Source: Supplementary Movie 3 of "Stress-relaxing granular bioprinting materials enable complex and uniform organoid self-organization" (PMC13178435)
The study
The authors make a bath material, MAGIC matrix, from alginate microgels mixed with Matrigel. A piezoelectric printhead extrudes dense cell slurries into it, and they test how the printed tissues form and develop.

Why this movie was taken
It belongs to the tests with different cell types. Human umbilical vein endothelial cells (HUVECs) are printed as vascular cords. For HUVECs the text describes MAGIC matrix supplemented with 1 mg/ml collagen I. The matching figure uses mCherry-expressing HUVECs, so the grey signal is probably mCherry, but the movie caption does not say so. Single panel, greyscale. The printhead has a fixed xy position and the microscope stage moves the plate, so printed material may shift across the view as the plate moves. The print plate is normally kept at 4–8 °C. Extrusion rate and stage speed can both be set by the user; the settings used here are not given. No time stamp or scale bar is visible in the two frames seen; playback speed is not stated.

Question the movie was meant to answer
What shape and dimensions do the endothelial cell cords have as they are printed into the matrix?

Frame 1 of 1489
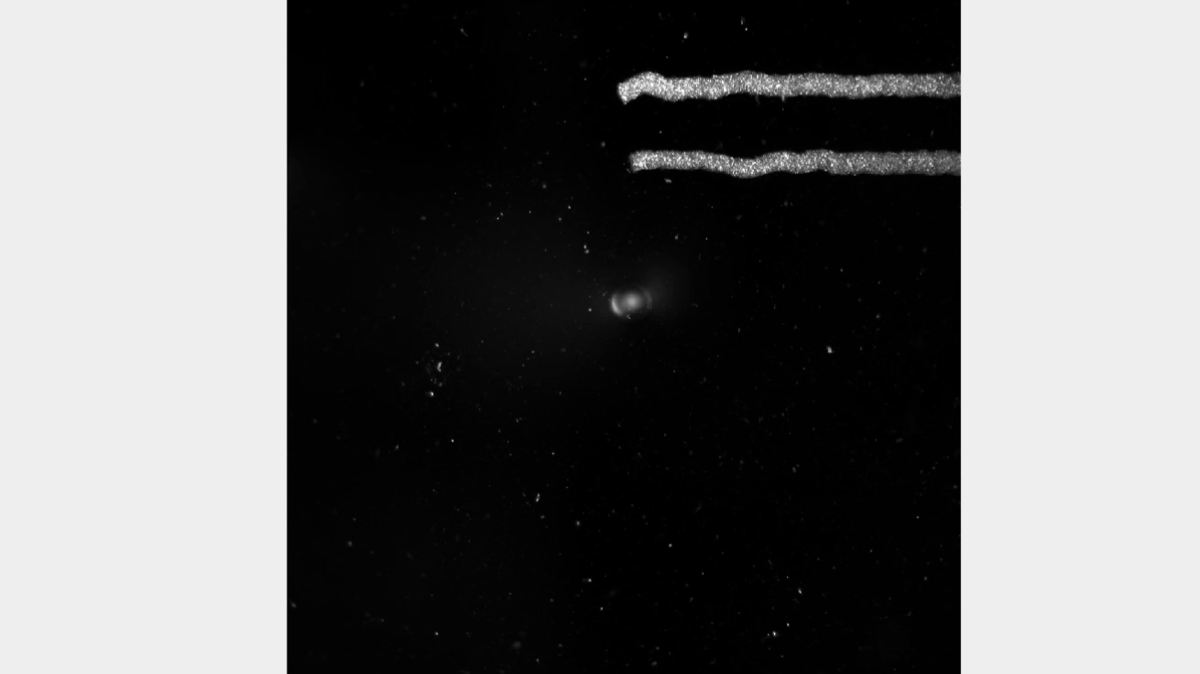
Human umbilical vein endothelial cells, which line vessels in the body, are here packed into a dense slurry and laid down as solid cords in a soft bath. The alginate microgels in MAGIC matrix should yield around the moving nozzle and then re-solidify, trapping the cells where they land. Matrigel, and for HUVECs added collagen I, supplies laminin- and collagen-rich ligands that integrins can grip. In other work, warmed endothelial cells in such matrices adhere through VE-cadherin, contract and sprout; at printing temperatures of 4–8 °C, adhesion and actomyosin activity should be slow, so cord shape should mostly reflect extrusion rate, stage speed and matrix mechanics. The movie tests how uniform that starting shape is.

Two cords already lie parallel and separate, each with a free end. Their dense, grainy signal, probably mCherry, fits closely packed cells, and their sharp edges show that the matrix is confining the slurry with little visible spread. Both waver near their ends, probably from start or stop of flow or local matrix give rather than cell migration. The blurred glow away from them is probably cell-filled nozzle, out of focus, with no cord attached yet. Sparse specks may be stray cells or debris.

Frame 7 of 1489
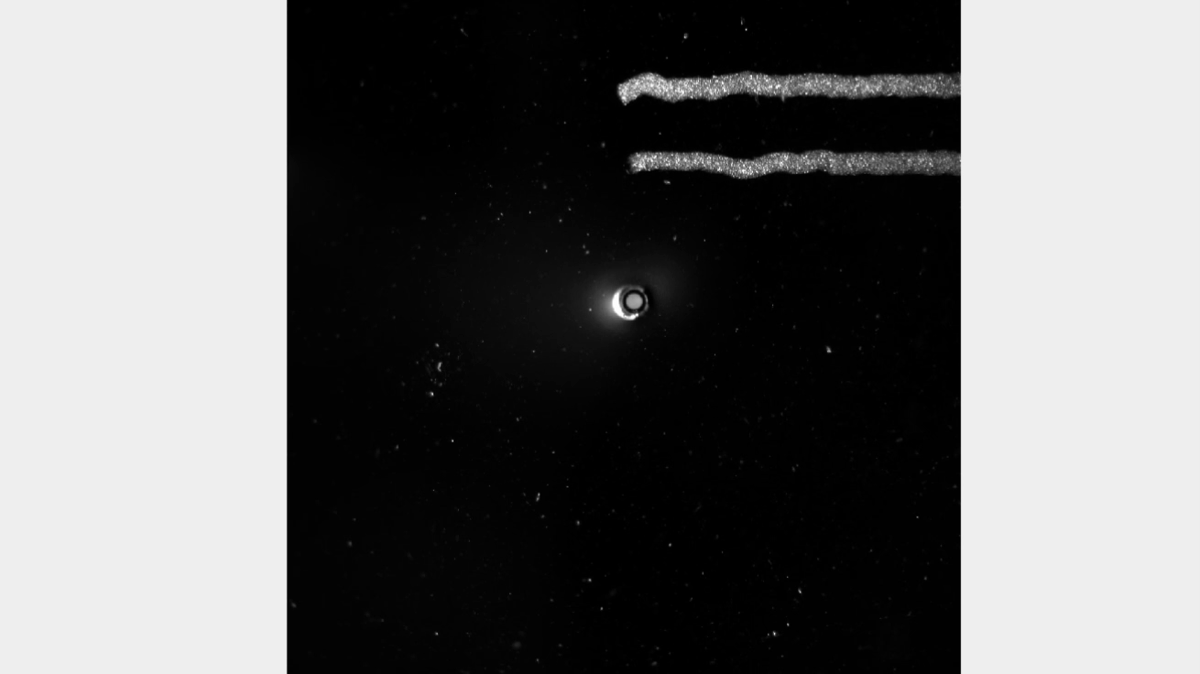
The endothelial slurry is being brought down to the printing depth, but no new cord has been laid yet. The blurred glow sharpens into a bright disc inside a dark ring, which fits a nozzle bore filled with HUVECs, seen end-on through its wall as the tip descends into focus. This supports the earlier reading of a loaded nozzle. The disc's even signal suggests that cells fill the opening. The brighter crescent outside the wall is probably cells clinging to the tip or light caught at its edge.

The finished cords keep their width, bends and free ends while the tip enters nearby. The matrix is drawn very slightly toward the nozzle, by about a twentieth of a cord width near the tip and less farther out, so the jammed microgels already pass some strain outward while still holding the cells. Cord width looks somewhat greater than the bore, so the slurry may spread slightly on leaving the nozzle, depending on the ratio of flow to stage speed.

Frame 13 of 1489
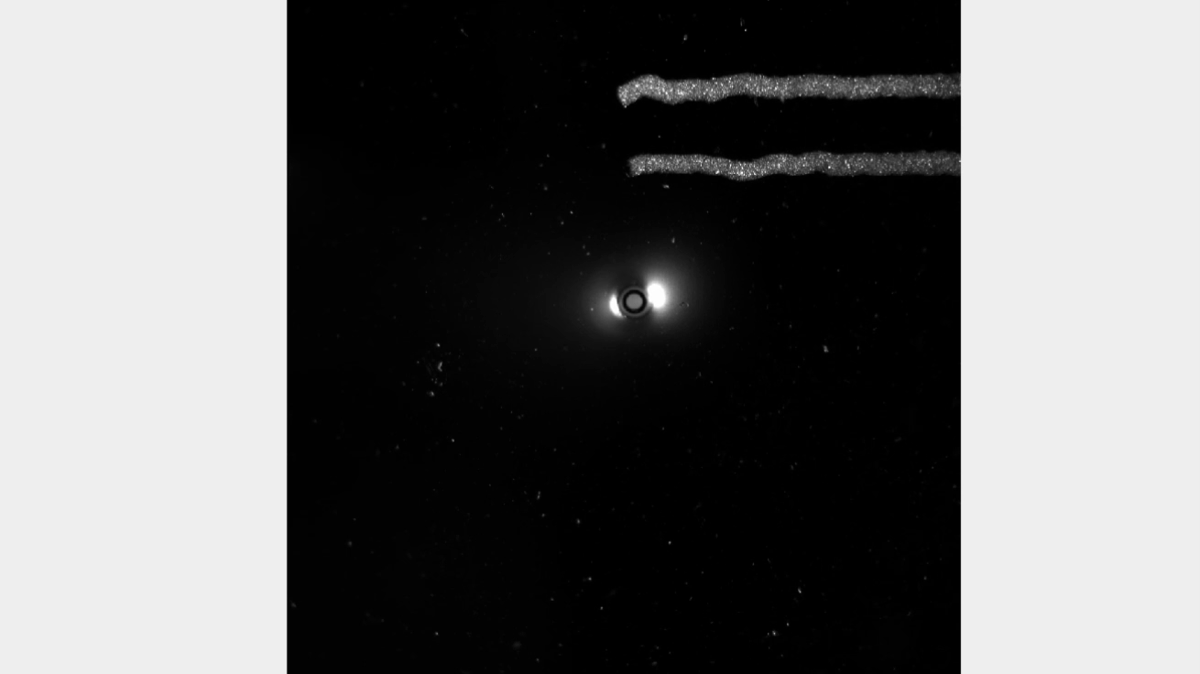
The endothelial slurry still fills the nozzle bore, and a second, very bright patch has appeared abruptly against the outer wall, on the side toward which the finished cords run. It is diffuse and lacks the cords' grain and sharp edges. It is probably light scattered or refracted beside the tip rather than escaped cells, since a print in the paper's Supplementary Movie 4 shows such a patch on the same side of its nozzle; a little leaked slurry cannot be excluded. No cord leads away yet.

The matrix is also deforming. Specks on all sides of the nozzle shift inward toward it, by up to about a fifth of a cord width nearby and almost nothing at the edges of the field, and the nearer cord shifts slightly more than the farther one. A uniform magnification change would do the opposite, moving distant specks most. The jammed microgels probably transmit strain as the tip moves vertically, drawing material inward. The cords move without losing width or continuity, consistent with passive transport; later recoil would point to elastic strain, lasting displacement to yielding.

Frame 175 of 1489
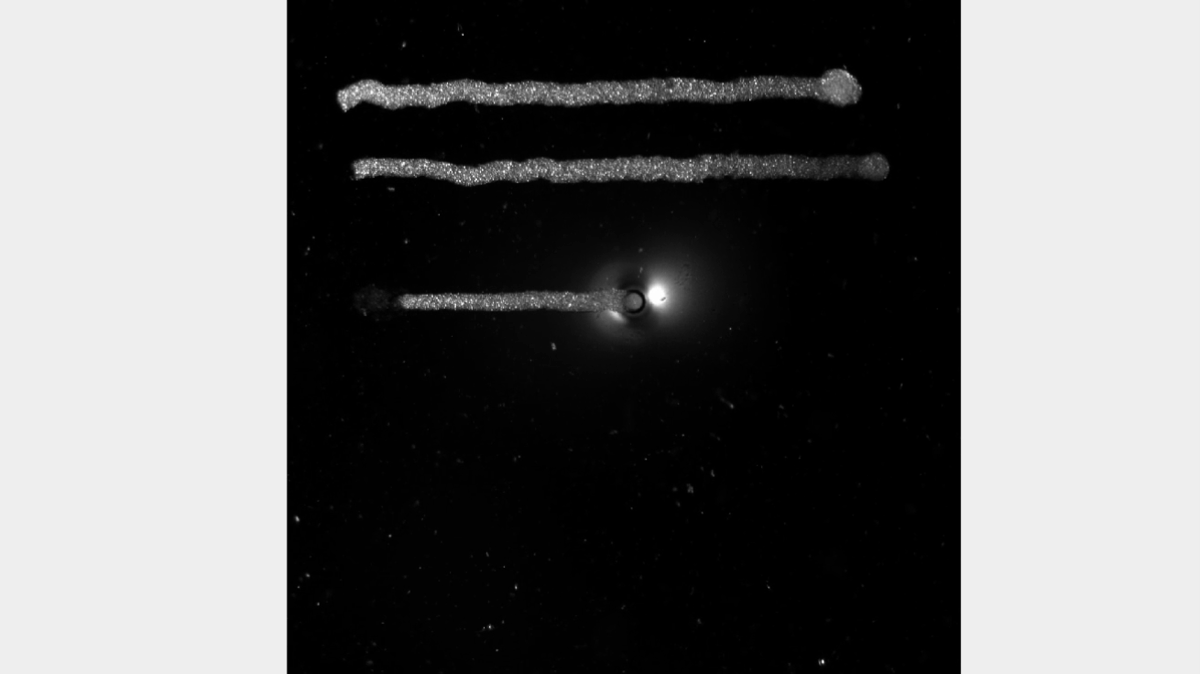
The endothelial slurry is now flowing steadily, and a third cord lengthens behind the nozzle as the plate moves at a nearly constant rate. The finished cords travel with the plate without changing shape, so this is passive transport rather than cell migration.

The first material left behind was sparse and streaky: bright material at the tip's trailing side gave way to scattered grains, leaving a faint patch before the dense, grainy cord begins. Cell delivery probably lagged stage motion, through pressure build-up or a dilute slurry front in the bore. The dense cord then stays straight but broadens gradually, from about three quarters of the bore's width near its start to about the bore's width behind the nozzle. Because the plate speed is steady, this points to rising flow. The cord is still narrower than the earlier ones, so spreading beyond the bore is not inevitable; already-laid parts show no visible swelling or relaxation.

The bright patch stays with the nozzle and adds nothing to the cord, which fits light scattered at the tip better than an extrusion burst. The older cords' far ends are rounded bulbs, probably where flow continued while the plate paused.

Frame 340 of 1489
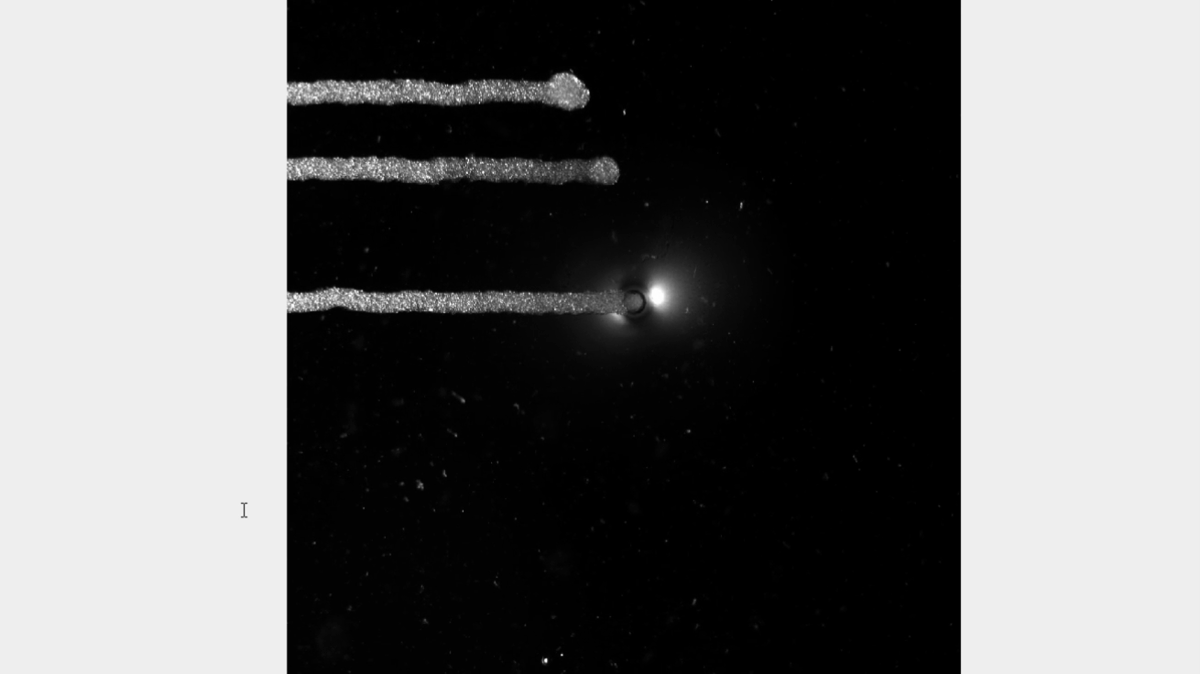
The HUVEC slurry has kept flowing for the whole length of the third cord, whose start has left the view, and the plate has just stopped under the nozzle. Grainy cells are already beginning to cover the trailing part of the tip's rim, so flow is probably continuing although the plate is still.

The cord broadened gradually as it was laid, from clearly narrower than the bore to slightly wider than it, with most of the gain before a shallow bend and little after it. The plate moved at an almost constant speed throughout, so more cells must have been delivered per distance travelled. Flow probably took time to reach its steady rate as pressure built in the loaded nozzle.

The bend formed close behind the tip, then rode away with the plate without straightening or sharpening. The matrix probably re-solidified quickly enough to fix it, and such bends look set at deposition, perhaps by a flow pulse or local matrix slip, rather than by later cell contraction. No laid segment visibly swells, beads or breaks.

The second cord's abrupt step to a dimmer stretch also travels with it, so it belongs to that cord, through cell density or depth, more than to uneven lighting.

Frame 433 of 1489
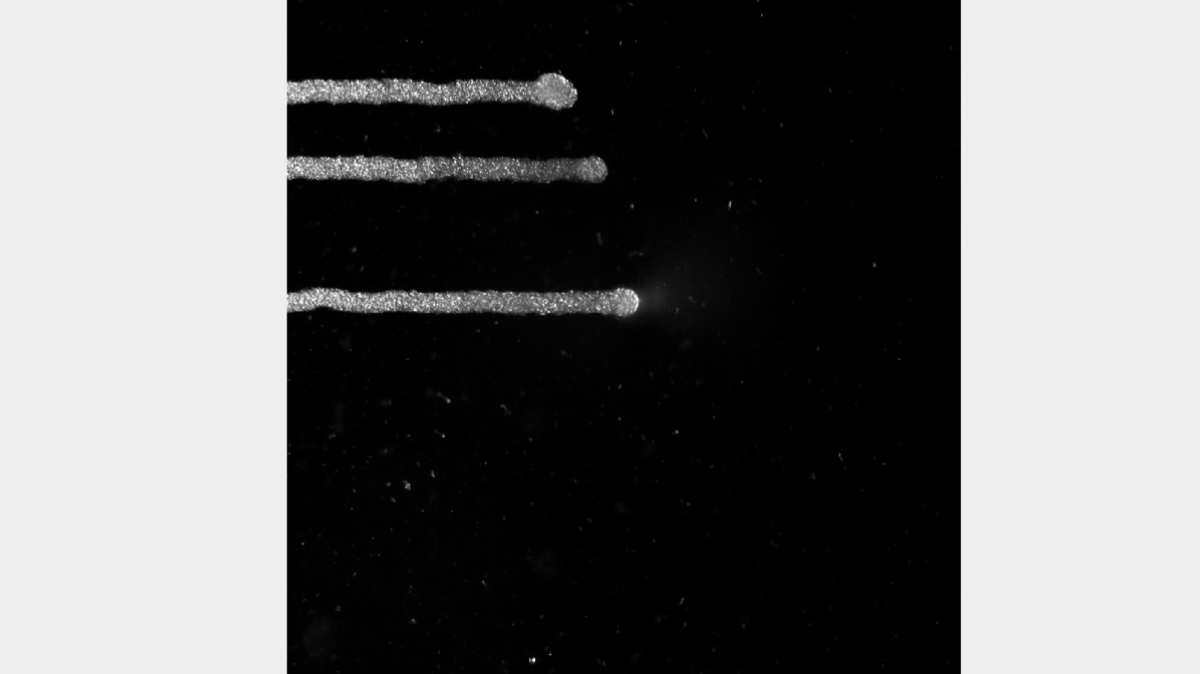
The third cord is now finished: the nozzle has lifted away, leaving the endothelial cells with a compact, rounded free end. The bulb formed in view. After the plate stopped, grainy cells kept spreading over the tip's dark rim for some 60 to 80 frames and built up around the bore, so slurry continued to ooze out under residual pressure. The plate then shifted by about half a cord width, carrying cords and specks together and uncovering the far rim, and the nozzle left soon afterwards.

The bulb is about a third wider than the cord and smaller than the first cord's. This confirms, for this cord, that a bulb is residual outflow under a stationary nozzle. No trailing thread is seen, so the matrix seems to close around the cells as the tip leaves. The bright patch vanished with the nozzle, as light scattered at the tip would.

As the nozzle leaves, the matrix begins to spring back: the cord's end and nearby specks move outward by roughly a tenth of a cord width, while those far away do not move. That is local elastic recoil, opposite to the inward pull seen when the tip settled. The cord's last stretch looks brighter, probably because the tip no longer obscures it.

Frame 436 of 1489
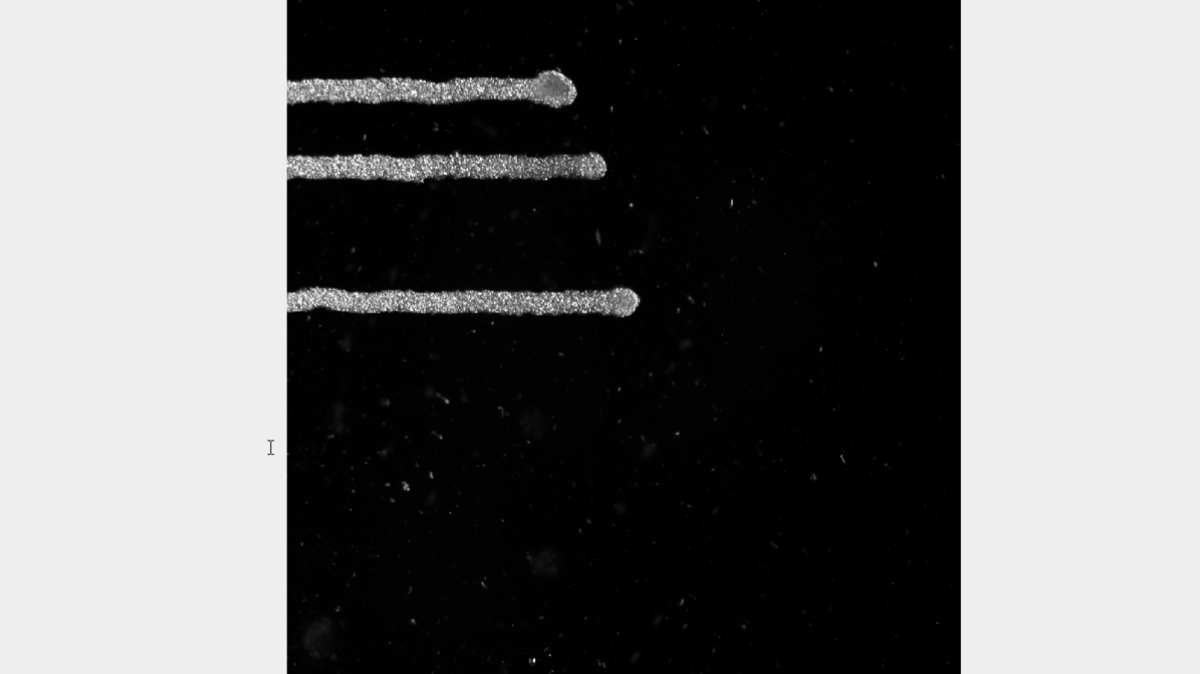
The endothelial cells stay in one piece as the nozzle fully withdraws: its glow is gone, and all three cords keep their bends and rounded ends. No trailing thread or collapse follows, so the matrix is holding the slurry without the tip. Over so few frames, this says nothing about later adhesion or contraction.

The matrix is still springing back. Cords and specks on all sides move away from the withdrawal site, by about an eighth of a cord width at middle distances and less toward the edges of the field. The two older cords therefore sit slightly farther from the third. A magnification change would grow with distance, so this is probably elastic recoil of the jammed microgels, carrying the cells passively.

The image also changes, since the grain sharpens along the cords and different specks come into view; focus, or the cells' depth, may have shifted. The first cord's bulb now looks duller at its centre than at its rim, probably because it is thicker than the cord, rather than because a lumen has formed. The second cord's dimmer stretch also brightens and becomes grainy, which favours depth or lighting over cell density in my earlier reading.

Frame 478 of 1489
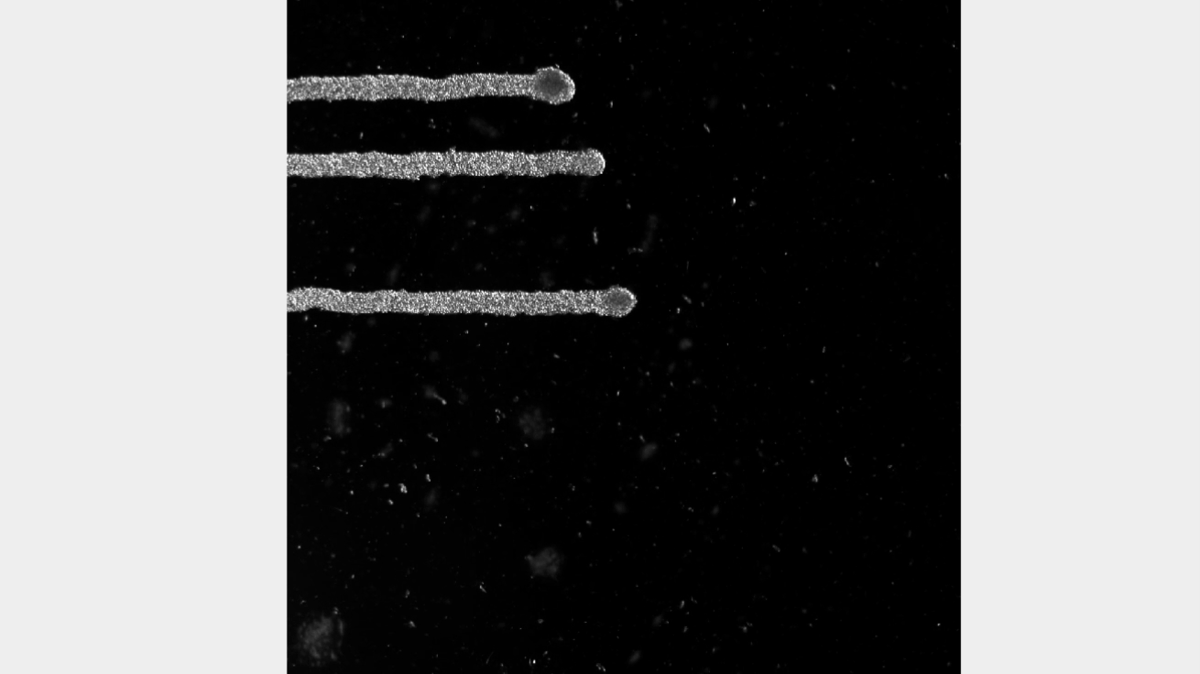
The endothelial cords hold their printed form while the bath around them finishes relaxing: no nozzle is present, no cells are being added, and all three keep their bends and free ends. The matrix continues to support the slurry, with no visible rounding up, beading or spreading.

Cords and scattered specks keep drifting outward from the place where the nozzle withdrew, fast at first and then more slowly. The third cord's shaft slides back along its own line by up to about a quarter of its width, and the older cords move slightly away from it. Specks in the middle of the field move about as far as distant ones, whereas a magnification change alone would leave the middle almost still, so slow elastic recoil of the microgels is the better reading; refocusing may add to it.

The image keeps changing too. Individual grains sharpen to the tip of the second cord, and faint clumps elsewhere in the matrix come into view. The third cord's bulb now develops the same dull centre and bright rim as the first, well after the tip left. That timing favours thick, densely packed bulbs seen under a new focus or lighting over an opening lumen, though a dimple left by the withdrawing nozzle remains possible.

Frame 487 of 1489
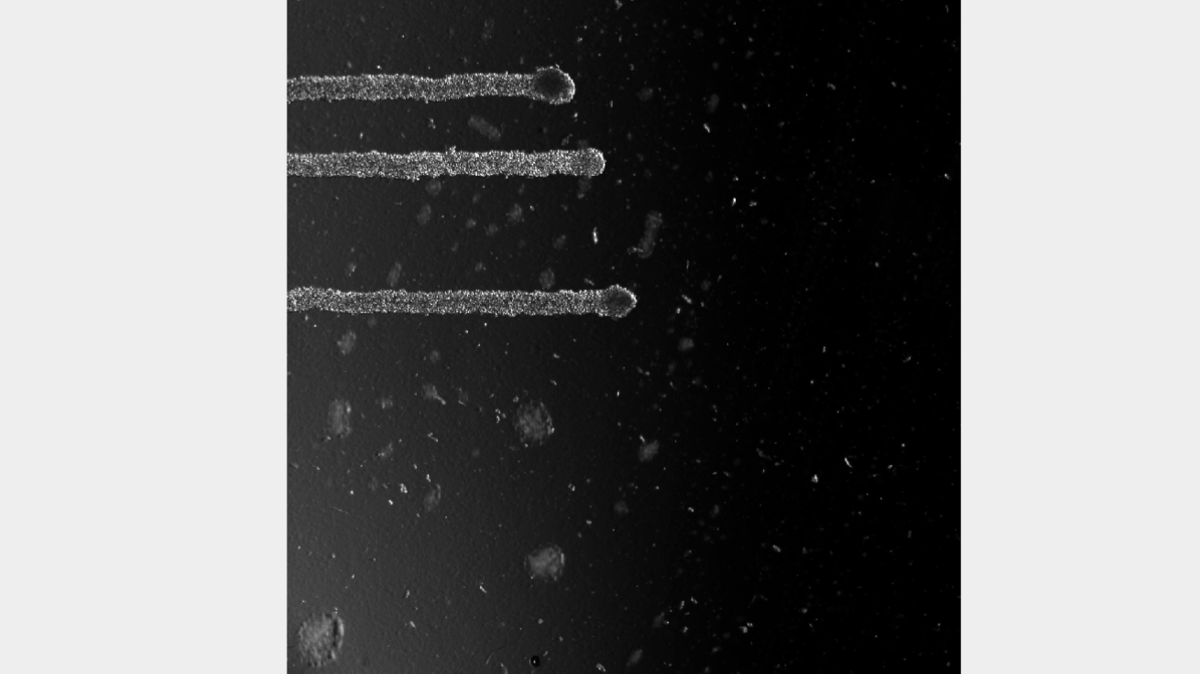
The endothelial cords are still at rest: all three keep their width, bends and bulbs, with no beading, spreading or drift, so the matrix goes on holding cells that show no visible contraction.

What changes is the lighting, as a background glow spreads in from the side the cords run toward and gives the matrix a fine, shaded relief. That texture is probably the packed microgels, or the interfaces between them, now seen by oblique transmitted light. Faint clumps gain edges without moving; they may be cell aggregates or matrix lumps.

Within the cords, grains stay bright while the spaces between them darken, and two bulb centres darken most. Thick, densely packed cells would scatter or block light this way, so a lumen remains unlikely. Much of the signal may therefore be light scattered by cells rather than mCherry, and I should not have credited the earlier sharpening and dull bulb centres to focal depth alone.

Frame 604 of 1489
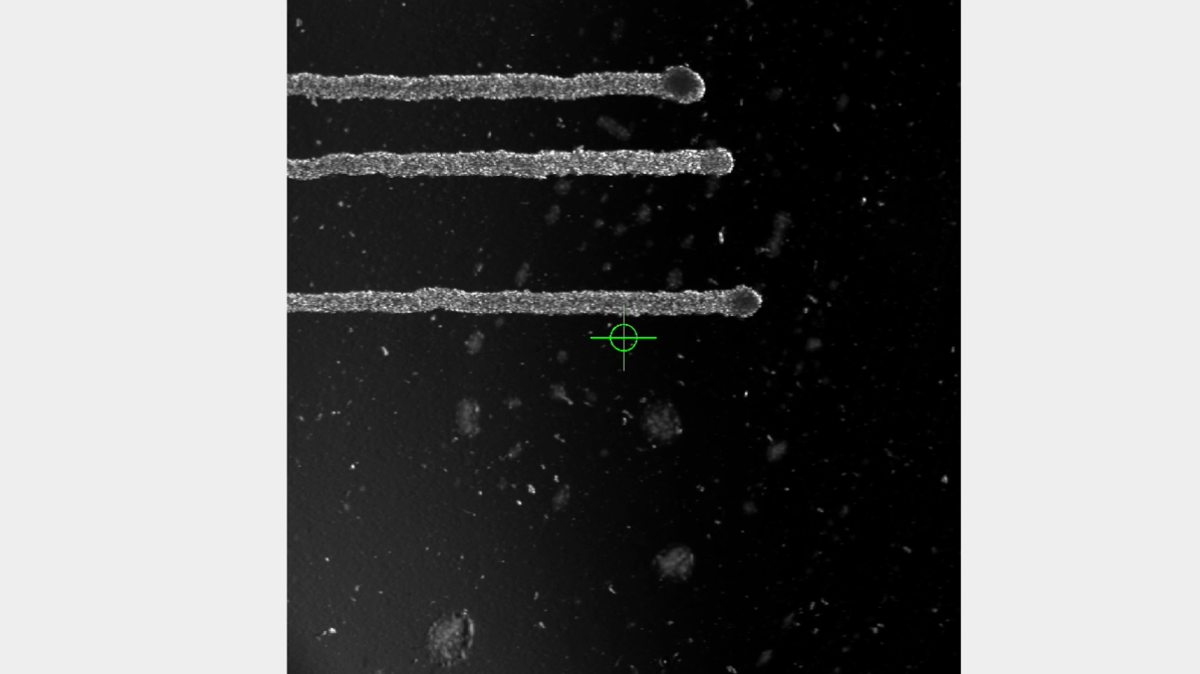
The endothelial cords keep their printed form while the plate carries them along. After a long pause, plate motion starts and speeds up, moving all three cords, the faint clumps and the scattered specks together toward the cords' free ends. The cells therefore remain locked in the matrix, with no migration, lagging or visible shear between cord and bath. The slight lengthwise streaking of the grain is motion blur, not cell elongation.

The third cord's shallow bend returns to view at the same distance from its bulb, with the thinner, earlier-laid stretch beyond it. This supports bends and width differences being fixed at deposition, with no detectable shortening or relaxation so far.

The bulbs' dark centres and bright rims persist as they move into a dimmer background, and the largest bulb is darkest. Thick, tightly packed cells still explain this better than a lumen, though a withdrawal dimple is not excluded. Because the cords stay bright there, their signal does not simply follow the background glow; fluorescence or scattering could produce it.

